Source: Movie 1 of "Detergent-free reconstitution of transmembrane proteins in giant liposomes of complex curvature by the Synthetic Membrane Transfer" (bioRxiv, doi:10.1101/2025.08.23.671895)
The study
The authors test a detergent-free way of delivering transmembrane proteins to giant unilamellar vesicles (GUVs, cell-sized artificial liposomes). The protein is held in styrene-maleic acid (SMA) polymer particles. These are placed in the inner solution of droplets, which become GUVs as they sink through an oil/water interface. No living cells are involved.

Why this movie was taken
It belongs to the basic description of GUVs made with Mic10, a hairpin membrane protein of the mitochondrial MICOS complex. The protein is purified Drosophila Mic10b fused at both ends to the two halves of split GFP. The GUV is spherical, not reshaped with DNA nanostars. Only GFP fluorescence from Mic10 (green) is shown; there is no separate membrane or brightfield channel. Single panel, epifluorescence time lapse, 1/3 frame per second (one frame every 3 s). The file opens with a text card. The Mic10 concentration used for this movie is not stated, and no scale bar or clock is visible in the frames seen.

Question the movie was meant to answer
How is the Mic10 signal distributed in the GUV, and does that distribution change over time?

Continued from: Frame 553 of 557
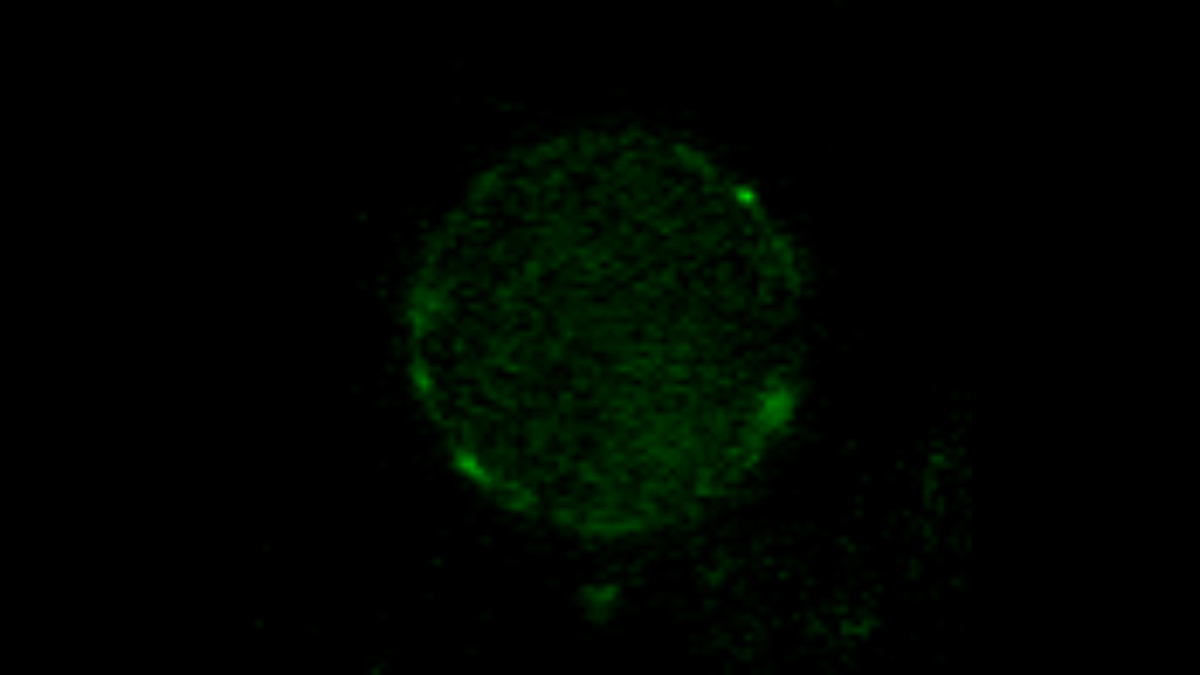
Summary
Mic10, a hairpin protein that shapes crista junctions in mitochondria, was carried by SMA particles into a GUV without its MICOS partners. After the title card, the vesicle appears at frame 198. Each exposure is held for six file frames, so the 60 exposures span about 177 s.

Mic10 is already clustered at the start, so assembly happened before imaging. Within the first 3 s step, clusters shift along the rim. The rim pattern resembles the preceding exposure only slightly more than chance, and by about 30 s no resemblance remains. Some neighbouring clusters move in opposite directions, which simple in-plane rotation cannot produce; independent diffusion in a fluid bilayer explains this better, although wobble may contribute. Clusters probably also pass onto membrane above or below focus, since bright ones become scarce and then return by about 177 s (frame 553). A few sharp spots well inside the outline, clearest at about 120 s (frame 439), are probably lumenal. Encounters leave no lasting larger assembly that can be traced. The rim stays round with a steady radius, while the interior signal falls to about a third.

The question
The Mic10 signal is uneven: several bright clusters sit on the membrane, over a weaker signal along the rim and across the interior. The distribution changes continually because clusters move, but the overall pattern persists without evident coarsening: focused rim clusters become neither brighter nor wider, and roughly four to six of comparable brightness remain per exposure (frames 205, 265, 379 and 553; opposite motions between frames 253 and 265).

The movie clearly shows clustering and rearrangement in this vesicle, and strongly supports lateral mobility. It answers the rest partly: 3 s sampling prevents reliable tracking, so no diffusion coefficient or fusion rate can be given, and epifluorescence cannot separate lumenal protein from dispersed Mic10 in membrane outside focus. Native-like oligomerisation remains unproven.

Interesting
1. The interior signal falls to about a third, while the brightest rim clusters lose only about a fifth. Bleaching probably contributes, since Mic10 clusters also fade in the study's dumbbell movies. Uniform bleaching alone would dim both pools alike, unless image scaling removed background, so the lumenal or dispersed pool may be lost faster or move into clusters. The unequal dimming is clear, its cause is not. Confocal imaging with a membrane dye, and unexposed control vesicles, would separate these.

2. Clusters meet without evident coarsening. In cells, fly Mic10b forms clusters at moderate expression and filaments at high expression, and co-expressed Mic13 or Mic26 suppresses the filaments (PMC10803214). Here those partners are absent, yet no long filament is resolved. Oligomer size may be limited, or retained SMA or misfolded protein may prevent fusion; three minutes may also be too short, so I have low confidence in any mechanism. Two-colour Mic10, faster imaging and glycine-motif mutants would test it.

3. In dumbbell-shaped GUVs from the same study, Mic10 clusters repeatedly mark the necks, whereas on this sphere they wander. This suggests that membrane shape, rather than immobility of the clusters, holds them there. Comparing the same protein batch before and after reshaping would test it.

4. GFP-positive particles move outside the GUV, although protein was loaded into the inner solution. They may be small vesicles, or protein released from droplets or burst vesicles. Their presence is certain, their identity is a guess. A membrane dye would identify vesicles, and a membrane-impermeant GFP quencher or protease could test which pool is exposed.

